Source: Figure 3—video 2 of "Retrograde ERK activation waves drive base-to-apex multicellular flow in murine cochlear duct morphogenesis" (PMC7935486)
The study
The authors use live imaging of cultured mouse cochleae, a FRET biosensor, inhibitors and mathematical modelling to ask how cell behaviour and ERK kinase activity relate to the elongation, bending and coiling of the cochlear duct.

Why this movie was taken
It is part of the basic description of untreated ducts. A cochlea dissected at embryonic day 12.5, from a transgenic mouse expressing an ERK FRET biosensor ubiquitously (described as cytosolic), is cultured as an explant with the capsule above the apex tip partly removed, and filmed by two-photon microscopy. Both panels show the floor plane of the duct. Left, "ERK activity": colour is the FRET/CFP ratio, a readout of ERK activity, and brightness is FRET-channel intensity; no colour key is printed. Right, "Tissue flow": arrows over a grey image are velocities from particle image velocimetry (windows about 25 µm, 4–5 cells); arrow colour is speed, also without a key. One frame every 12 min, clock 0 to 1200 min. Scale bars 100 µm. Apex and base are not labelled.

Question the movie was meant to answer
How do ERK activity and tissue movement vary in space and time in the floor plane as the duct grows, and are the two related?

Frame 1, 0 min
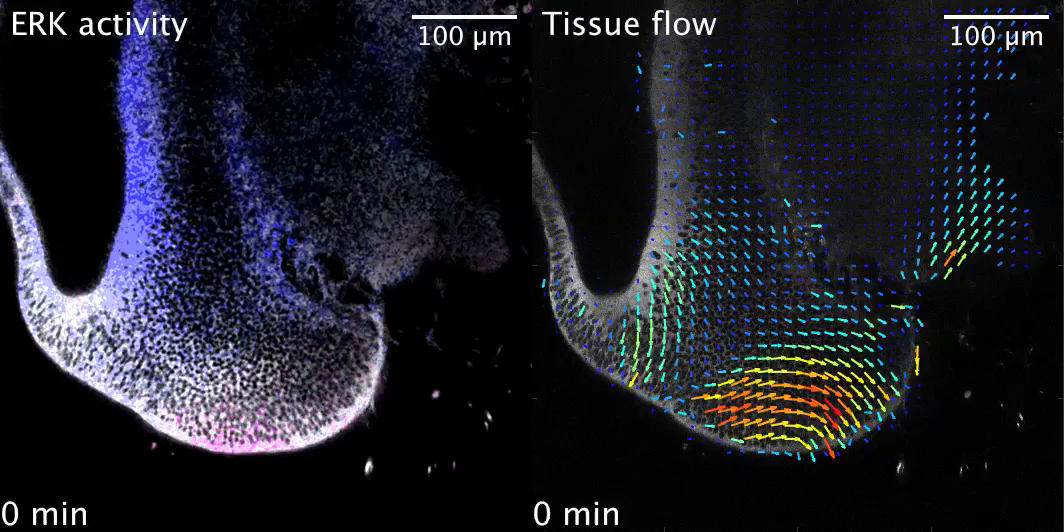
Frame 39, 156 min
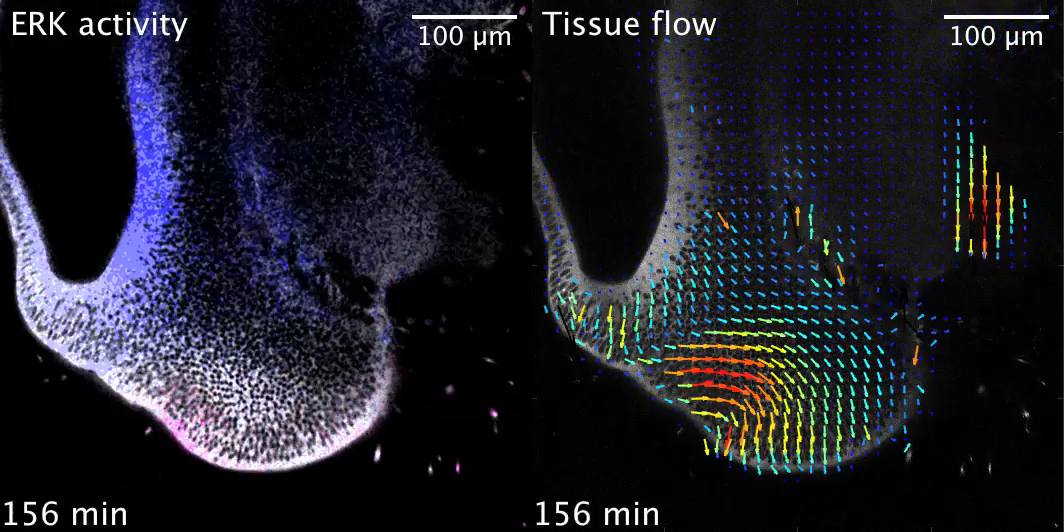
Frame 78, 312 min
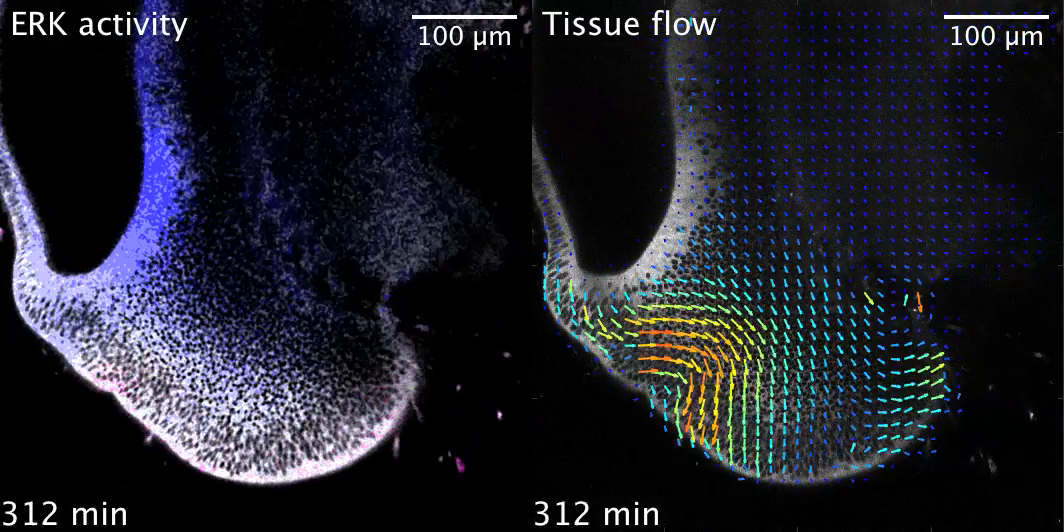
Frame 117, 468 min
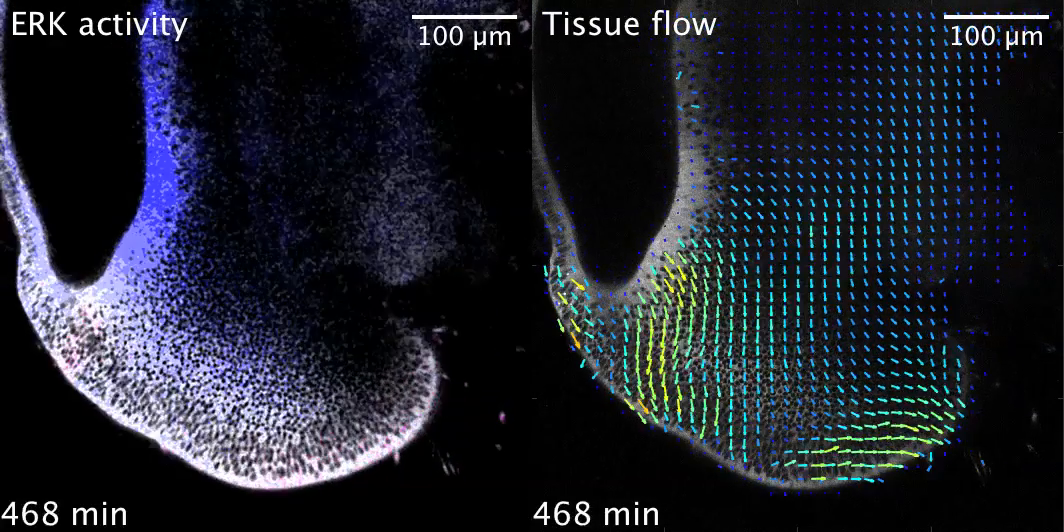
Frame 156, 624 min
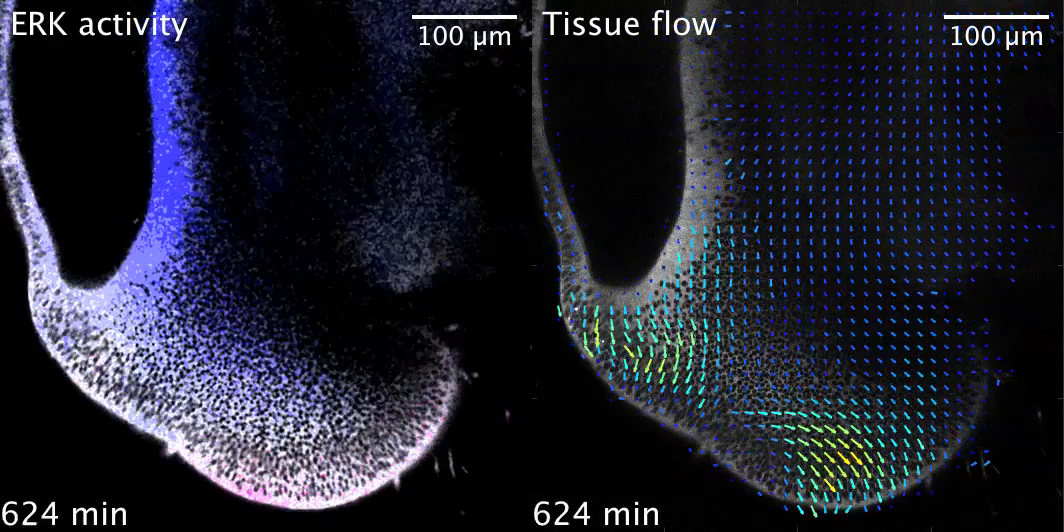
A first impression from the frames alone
Repeated ERK waves travel baseward while cells stream apexward, on top of a fixed lateral-high, medial-low ERK pattern. Seen: a high-ratio patch moves from mid-margin to the neck between 0 and about 500 min, and a second does so between about 540 and 1090 min, at 0.3-0.5 µm/min. The fast-flow zone stays level with it, while arrows inside that zone point the other way, toward the apex and then outward. Inference: cells are not carrying the active state, so it is probably relayed by a medium that recovers and refires. Relay against the cell stream could move net tissue toward the growing tip if cells are freer to move during one phase of the wave than the other. The background does not predict repetition or opposite directions.

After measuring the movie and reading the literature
ERK waves run against cell flow in cochlea
In one growing mouse inner-ear duct, two successive waves of a signalling enzyme's activity travelled away from the tip while the tissue under them moved toward the tip, which is the main result the source paper itself reports.

The cochlear duct lengthens at its tip, although the paper finds most dividing floor cells nearer the base. The first reader saw ERK activity moving away from the tip while cells streamed toward it. That is really there, and it is the paper's central claim. What this movie cannot test comes first: no cell was followed through a wave, and two waves do not prove that the tissue recovers and refires.

A kymograph along the lateral margin shows two ERK ridges moving baseward at 0.37 and 0.38 µm/min, a median of 672 min apart. My own image correlation shows fast-flow bands with the same slope, yet under the ERK ridge the tissue moves apexward in 85 of 85 time points 58 µm inside the margin and 80 of 85 at 21 µm. Eighty per cent of ERK variance lies along baseward lines, above even a strict block-shift null (maximum 69%); brightness has no such direction and the medial wall is nearly still.

Cells therefore do not carry the active state. Local stretch rate leads ERK rate at 28 of 28 positions in one band and 26 of 28 in the other, by 24-30 min. This fits stretched cells switching ERK on, contracting and stretching their basal neighbours. The paper supports it with MEK, FGF-receptor and myosin inhibitors and a model. Ligand relay remains possible.

Results against a simple reading: tracers move faster at high ERK in only 7 of 8 and 6 of 8 cases, often by little, and those near the base gain almost nothing. Near the tip, flow pulses pass with hardly any floor ERK change, most simply because the wave begins on the roof side (Fig. 3K). The published simulation repeats about every 200 min by my reading.

Repeats: of two other ducts that I could test before drug, one shows a baseward wave (blebbistatin, coherence 0.64-0.66 against a null of 0.45) and one does not (cyclopamine). The paper itself plots two further samples and gives 0.42 µm/min from five waves in three samples.

The result is in the title, text and Fig. 3B-H. MDCK sheets show similar leader-to-follower waves (PMC8548211). Verdict: observation confirmed in this duct; relay well supported, refiring and phase-dependent mobility not shown; already reported.

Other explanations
1. Cells carry the active state: excluded at tissue level in this duct (85 of 85 and 80 of 85 time points). Single-cell tracking not done.

2. Artefact of drift, focus, bleaching or display: under 3%. Wave direction is absent from brightness, exceeds both nulls, and the medial wall is nearly still. The proxy is not a calibrated ratio.

3. Diffusible ligand relay, with ERK driving flow one way: about 15%. For: FGF-receptor inhibition cuts ERK and flow; MDCK waves need EGFR ligands. Against: strain rate leads. A mixed relay is open.

4. Phase wave of independent local oscillators: about 7%. For: only two passes, and wave 2 slows. Against: strain-ERK coupling; blebbistatin is no clean test because ERK rises everywhere.

5. A helical 3D wave crossing the floor plane: compatible with relay; Fig. 3K and video 4 place the start on the apical roof.

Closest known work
PMC7935486 (source paper, opened): same movie, same claim and sign, 0.42 against my 0.37-0.38 µm/min. Left as new, both minor: the numerical interval of about 670 min, not seen in passages I read, and flow pulses near the tip with little floor ERK change.

PMC8548211 (opened in part): MDCK sheets, multiple leader-to-follower ERK waves needing EGFR ligands; different tissue and ligand.

PMC7892579, PMC12395394 (openings only): models of ERK-wave-driven migration and of stretch-activated contraction pulses.

Aoki 2017, Hino 2020, Boocock 2021, Hiratsuka 2015: cited by the source paper for the same principle; not opened.

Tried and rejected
Advection of active cells, drift and focus or brightness artefact were tested and rejected at tissue level. The cyclopamine movie before drug failed the same coherence test that the blebbistatin movie passed; magenta debris outside the duct and a curved, growing outline weaken it, but it counts against. Cells were not tracked singly: cytosolic signal and 12 min steps; the paper also calls automatic tracking infeasible. Refractoriness cannot be tested from two passes. Velocities under 100 µm in the 21 µm band contain mismatches. Failed scripts: checks and the last part of 32, rerun as 36.

